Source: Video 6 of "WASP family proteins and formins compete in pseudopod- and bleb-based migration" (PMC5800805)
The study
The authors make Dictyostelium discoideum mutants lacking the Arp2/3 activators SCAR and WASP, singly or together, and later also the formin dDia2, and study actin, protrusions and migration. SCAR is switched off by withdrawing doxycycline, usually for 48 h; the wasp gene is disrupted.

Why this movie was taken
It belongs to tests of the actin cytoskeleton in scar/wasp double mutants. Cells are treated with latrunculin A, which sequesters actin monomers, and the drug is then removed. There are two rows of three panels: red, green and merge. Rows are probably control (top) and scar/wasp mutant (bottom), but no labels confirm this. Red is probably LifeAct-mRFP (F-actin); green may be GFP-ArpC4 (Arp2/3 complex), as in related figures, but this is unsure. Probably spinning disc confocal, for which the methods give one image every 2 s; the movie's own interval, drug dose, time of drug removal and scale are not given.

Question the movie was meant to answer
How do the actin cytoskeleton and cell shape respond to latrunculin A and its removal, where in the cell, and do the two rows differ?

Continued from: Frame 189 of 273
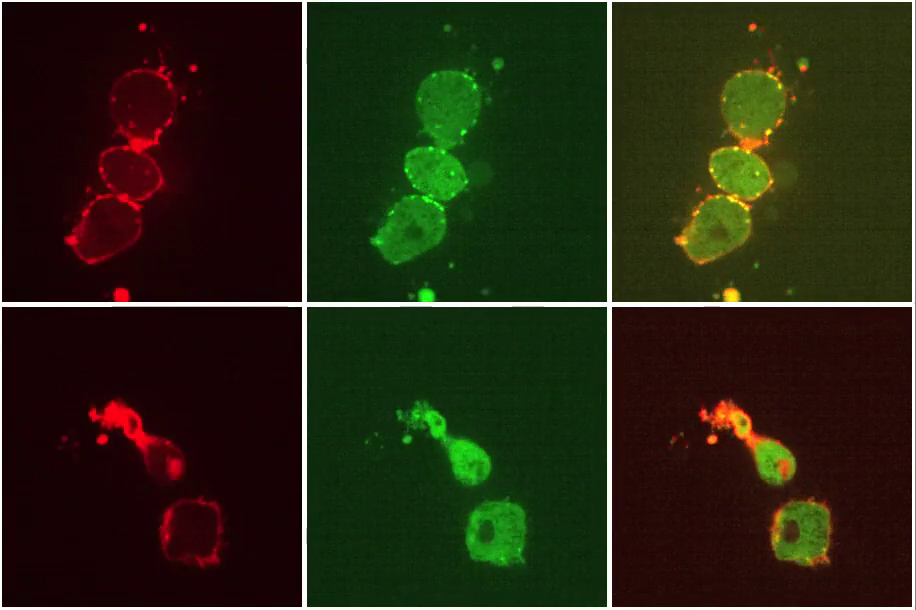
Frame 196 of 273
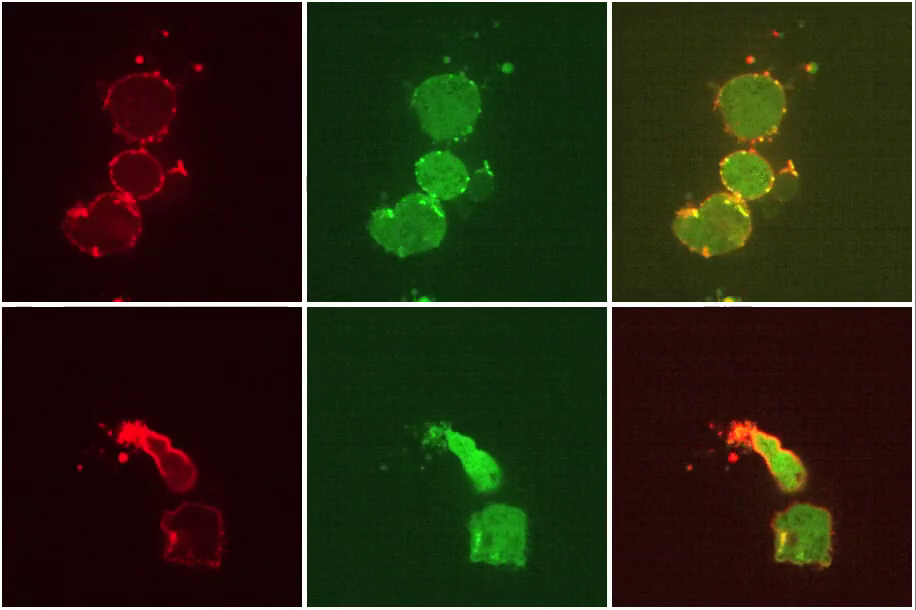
The upper presumed mutant rebuilds cortex over its bleb and now brings its rear along. From frame 190 the neck widens and fills with cytoplasmic Arp2/3 signal, and LifeAct closes around the bleb by 194, apart from a small bare swelling at the tip at 195. By 196 LifeAct outlines a continuous, wavy body. Meanwhile the LifeAct-rich rear, with the small bodies tethered to it, moves about half a cell diameter toward the bleb, while the neighbouring mutant stays in place. The field is therefore not drifting, and the bleb cycle is displacing the whole cell, though its grip on the substrate is not shown. The bright body in the bleb fades from view by 193, so I cannot settle whether it was the nucleus.

In the lower mutant, the large void collapses by 193, as a discharging vacuole would. A patch of LifeAct and Arp2/3 then appears on that side and lasts to 196, so the mutant can hold Arp2/3 on actin for several frames.

The lower presumed control trades its angular end for shifting projections: a corner rich in both markers at 193–194 dwindles while patches brighten beside a notch. My reading of a sustained polarised shape was therefore premature. Beside the third cell, a forked fold with both markers appears on a faint sphere, perhaps a ruffle on a bleb or out-of-focus cell.

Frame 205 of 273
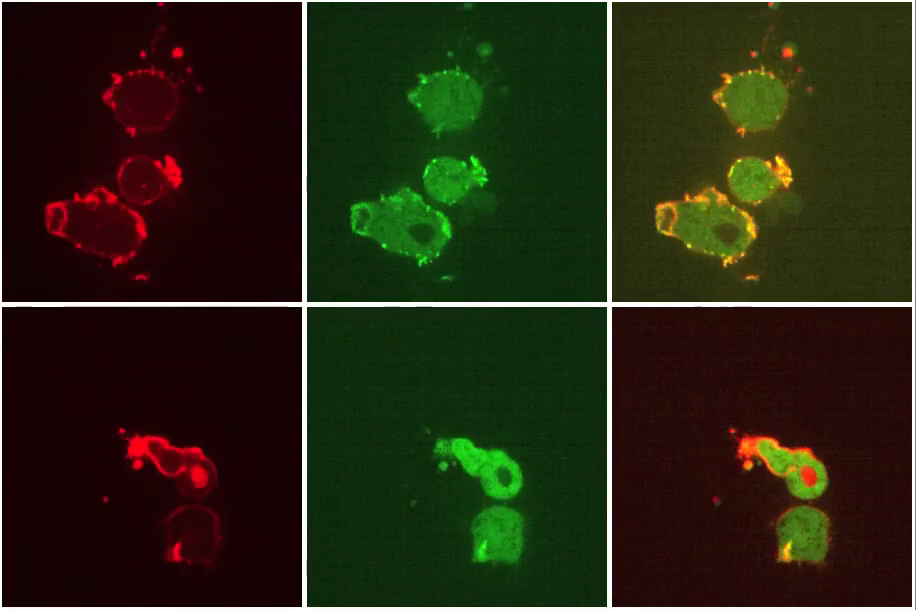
The lower presumed control now makes large ruffles from branched actin, the strongest protrusive activity so far. Between frames 197 and 199 its notched side erupts into frilly folds carrying LifeAct and Arp2/3. These extend through 203, and by 205 the cell is elongated, with a LifeAct- and Arp2/3-lined loop around an empty space at one end. This is probably a macropinocytic cup seen in section, though closure and uptake are not shown. The forked fold beside the third cell grows into a ruffle on that cell's edge, so it was probably never on the faint sphere.

The upper presumed mutant blebs again: a blurred sphere appears beyond the LifeAct-rimmed tip at 201–202 and is sharp and large by 205, with LifeAct still crossing its base. The LifeAct-bright, Arp2/3-free body lies inside it, and its smooth oval shape favours a nucleus over actin debris. The lower mutant keeps its patch of LifeAct and Arp2/3, which sharpens into a wedge without spreading into a ruffle.

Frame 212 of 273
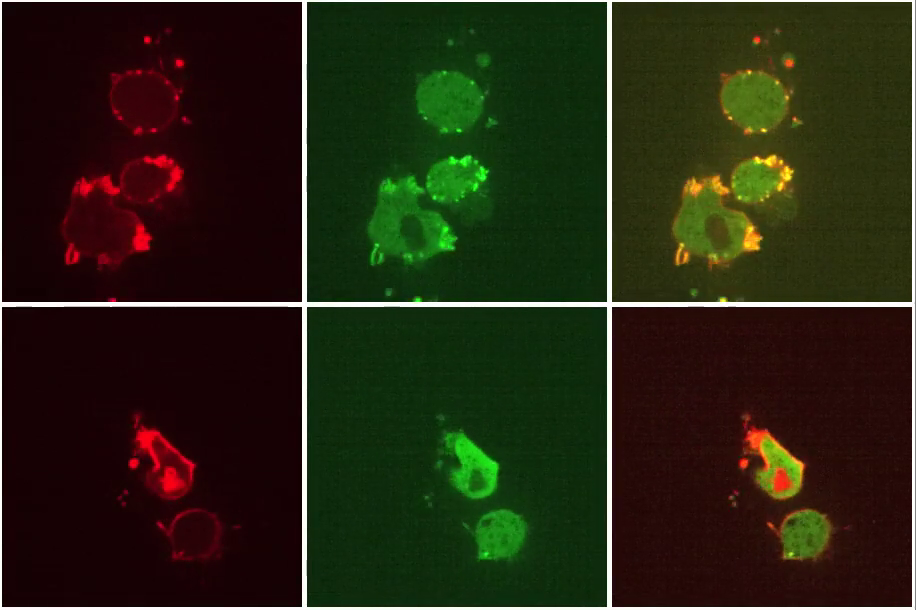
The lower presumed control dismantles its cup and redistributes branched actin into several competing ruffles. The loop at its end shrinks by 207 and is gone by 209, with no lined vesicle left inside, so this looks like an abortive cup or collapsed ruffle rather than uptake. Frilly folds carrying LifeAct and Arp2/3 then gather into separate clusters with smoother cortex between, and the former cup end draws in, so no single front has won. The third cell spreads its ruffle along one edge, while the upper control loses its small folds and is round again with isolated patches.

The upper presumed mutant reabsorbs its bleb. Between 207 and 209 the neck opens and the body becomes a wedge outlined by LifeAct, with the probable nucleus near its broad end. A rounded, LifeAct-poor lobe remains there, perhaps a new bleb. The lower mutant's LifeAct and Arp2/3 wedge dwindles to a small focus by 209, but it keeps spikes with little Arp2/3, plausibly formin-built filopodia.

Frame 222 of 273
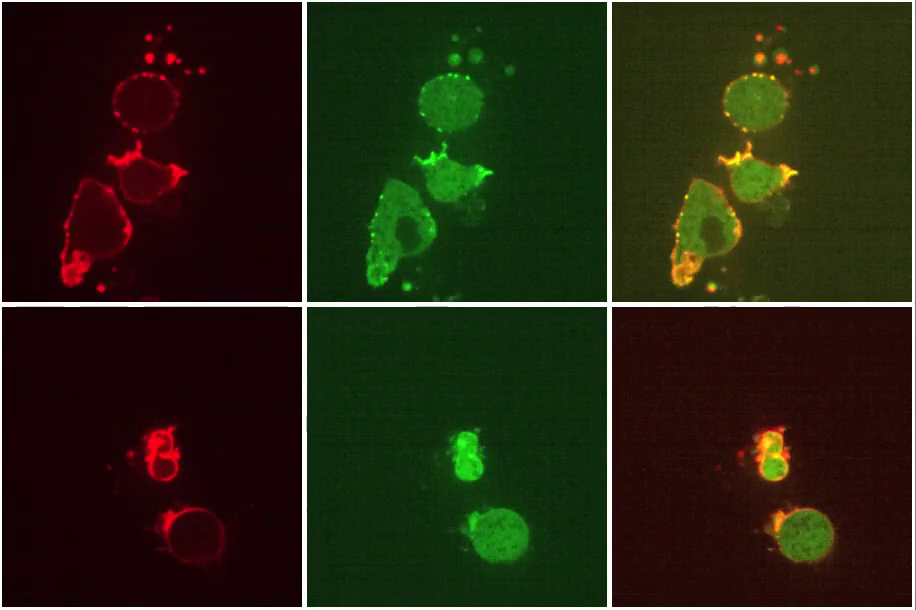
The lower presumed control now concentrates its branched actin at one end. Its competing ruffles flatten by 217, while the pair of folds at the opposite corner thickens into a looped cluster of LifeAct and Arp2/3, and the cell becomes teardrop-shaped. One site has won for now, probably as a ruffle or macropinocytic cup, but net crawling is not shown. Its persistent void excludes Arp2/3 but not LifeAct, which suits a nucleus. The third cell narrows its ruffle to one pole, but from 217 a thread carrying both markers appears beside it and by 222 joins it as a branched fold, so it now has two opposed protrusions. The upper control stays round with more edge patches.

The upper presumed mutant contracts to a smaller section, and by 222 a LifeAct-rich waist divides two rimmed lobes, either a cortical constriction or old cortex left across a bleb base; focus drift may add to the shrinkage. Its centre now lies about two cell diameters from where it stood at 131, while its neighbour has shifted less than half a diameter. The lower mutant gathers LifeAct into a clump on one side while the rest becomes smooth and round, resembling the earlier cap-and-bleb polarity. At 217-219 a streak of Arp2/3, about twice the cytoplasmic signal, runs along this actin, so the clump contains some branched network.

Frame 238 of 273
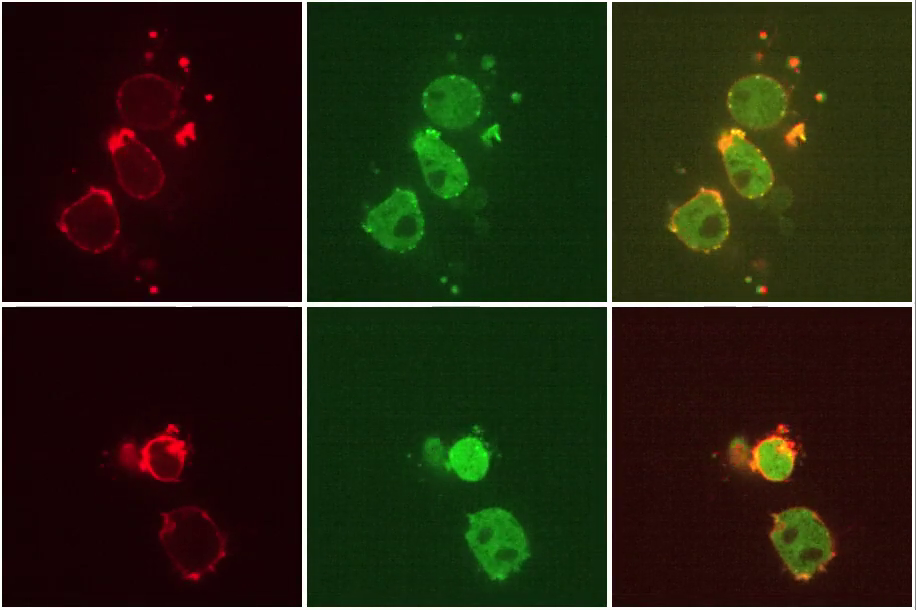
The presumed controls again shift branched actin between sites rather than settle on a front. The lower cell draws its looped cluster down to a knob by 227; a spot of both markers lies inside the cell at 227-229 and is gone by 230, perhaps actin on a small endocytic vesicle or a remnant of the cup. The cell is nearly round, with scattered cortical points, by 233–235. By 238 an arc and corner carrying LifeAct and Arp2/3 form on the side toward the third cell, opposite the old cluster, so the single winning site I described was short-lived. The third cell does the reverse: its branched fold closes into a ring by 230, probably a cup in section, while its opposite tip regresses by 233. It is now elongated behind one actin-rich pole, but uptake and crawling are not shown. A separate fold with both markers appears nearby from about 230, perhaps a ruffle from an out-of-plane cell edge.

The lower mutant pushes shallow LifeAct-poor lobes of cytoplasm outside its cap from 232. They gain a thin rim by 235 while points of the old cap remain beneath, as in a small bleb; spiky corners, some with weak Arp2/3, follow. The upper mutant's two lobes become one LifeAct-rimmed body, and a blurred, cytoplasm-filled sphere enlarges beside it from 233, probably another bleb.

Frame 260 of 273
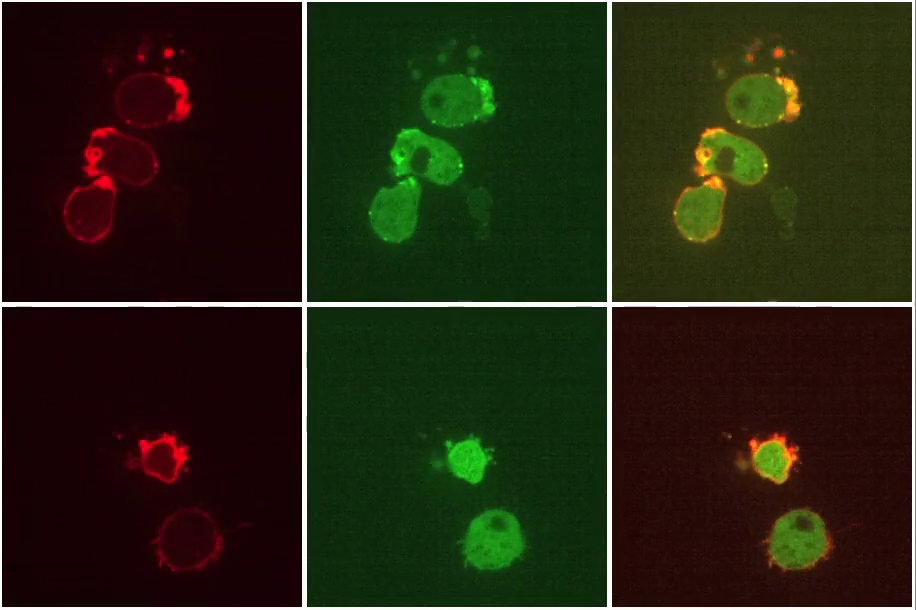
All three presumed controls now hold most of their branched actin at one pole while the rest of the cortex stays thin and smooth, the clearest polarity so far. The third cell keeps the pole it had at 238: its folds smooth into a cap by 242–245, flare at 247-249, then erupt into LifeAct- and Arp2/3-rich ruffles by 253. A small ring lined by both markers lies among them at 256–260, probably a macropinocytic cup or new vesicle in section. The lower cell first puts a brief projection out at its far corner at 240-242, then gathers folds on the side facing the third cell. The upper cell, long round, gains points at two opposite poles at 250-252; only one grows into a ruffle from 253. The third cell shifts only slightly toward its ruffles, so crawling is still unproven.

The upper mutant inflates a large lobe at 243-245, with LifeAct across its base, and absorbs it by 253. It then extrudes small spheres at 256-258, one already carrying a thin LifeAct rim, that are mostly gone by 260, leaving a knobbly LifeAct cortex. The lower mutant holds one LifeAct and Arp2/3 corner, about twice the cytoplasmic signal, through 253, but by 260 it is round with many fine spikes and little matching Arp2/3, consistent with formin-built filopodia.

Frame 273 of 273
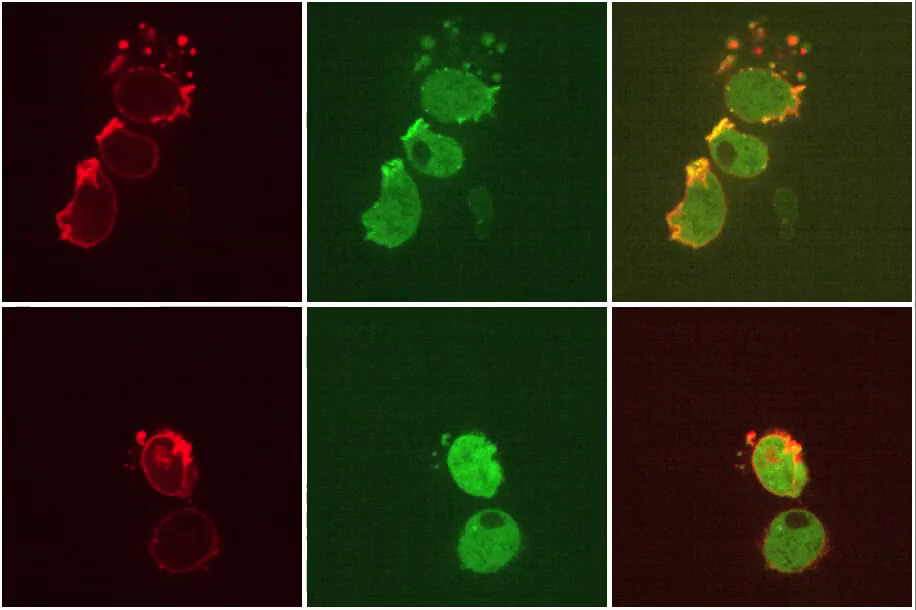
The presumed controls finish with mobile branched-actin protrusions, while the upper presumed mutant is still blebbing. The third cell loses the small ring by about 264, with no lined vesicle left inside, and its pole reshapes into a flat projection rich in LifeAct and Arp2/3. The lower cell's folds meet those of the third cell at 263-268; it gains a second ruffling end from 264 and lengthens between two fronts, so the single-pole polarity I described was brief for this cell. The upper cell's ruffle thins to a few points.

The upper mutant inflates a lobe by 262, takes it back, and puts out a small LifeAct-poor bleb at 267-269 that is gone by 271. Its round, LifeAct-bright, Arp2/3-free body reappears meanwhile, supporting a nucleus. The lower mutant loses most of its spikes.

Another mutant, with LifeAct thickest on one side, sweeps past between 264 and 272. Its actin-rich side turns as it goes, and it is too fast beside its neighbours for crawling, so it is probably rolling unattached. Without SCAR and WASP, cortex and spikes evidently recover, but sustained Arp2/3-rich ruffles do not, if the row assignment is right.

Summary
Dictyostelium cells hold their shape with a cortex of turning-over actin filaments. Latrunculin A depletes usable monomer, and washout lets filaments reassemble. Real time is unknown, so times are frame numbers. At frame 1 all cells are round, with mostly diffuse reporters and no continuous cortex. In the presumed controls, cortical points appear from about 41, a LifeAct arc with little Arp2/3 lines one cell at 46–48, and patches of matching LifeAct and Arp2/3 follow by 65–88, consistent with renewed branched nucleation. In the upper cell cytoplasmic LifeAct more than halves by 131 with little change in the whole-cell signal, so reporter moves onto filaments rather than bleaching. These patches turn over while the cells stay round. A small folded cluster stands out by 157; folds and ruffles are clear by 169 and strong by 197–205, then shift between sites; at 273 all three cells carry actin-rich projections. The presumed mutants regain LifeAct rims and spikes by about 112, with far less matching Arp2/3. The upper one repeatedly swells LifeAct-poor blebs and grows a LifeAct rim over several. Some are drawn back, but from about 131 to 217 the cell, rear included, shifts about two cell diameters along the bleb axis. The lower one makes one large bleb, then mostly spikes and shallow lobes. Formins and myosin are plausible drivers, but neither is imaged. Followed controls shift less than one diameter.

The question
The movie answers this partly. Actin reassembles at the cell edge in both rows, but in different forms. Presumed controls build discrete LifeAct and Arp2/3 patches, reaching three to four times the cytoplasmic Arp2/3 signal (131), then ruffles at changing poles (169, 212, 273). Presumed mutants rebuild a LifeAct-rich cortex and spikes, and deform mainly by blebbing (131, 169), with only small or brief Arp2/3 foci, at most about twice cytoplasm, and no lasting ruffles. The drug's initial effect is missing because frame 1 already looks treated, and the washout time is not given. Row and marker identities are inferred, only two or three cells per row can be followed, and focus changes, so recovery rates cannot be compared.

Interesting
First, mutant blebs form repeatedly from a LifeAct-capped cell, with LifeAct left across the bleb base (169, 205) like the F-actin scars of ordinary Dictyostelium blebs (PMC7007555), and the cell ends up displaced (189–205). Contractile cortex may regrow but anchor membrane poorly, and cycles in one direction may carry the cell. I am confident of the blebbing and displacement, less so of the cause or of any grip on the substrate. In Dictyostelium, formin A builds rear cortex and its loss causes excess rear blebs (PMC4598863). Myosin II inhibition, formin loss and a membrane marker would test this.

Second, presumed mutants hold some Arp2/3 on LifeAct: an edge pocket (160–166) and patches (196–205, 217–219). Residual SCAR or another activator could explain this; the signal exceeds nearby cytoplasm, so I am fairly sure the foci are real. Longer doxycycline withdrawal, SCAR blots and an Arp2/3 inhibitor such as CK-666, if effective here, would help.

Third, the upper mutant contains a LifeAct-bright, Arp2/3-poor body (131, 205–212, 267–271). It may be a nucleus accumulating reporter, and it may squeeze through the bleb neck. Stress-induced nuclear actin rods are a weaker candidate, since LifeAct-GFP did not reveal them in this species (PMC5225641). I am fairly unsure, because it fades from view between sightings. A histone marker, and a control fluorophore without LifeAct, would separate these possibilities.

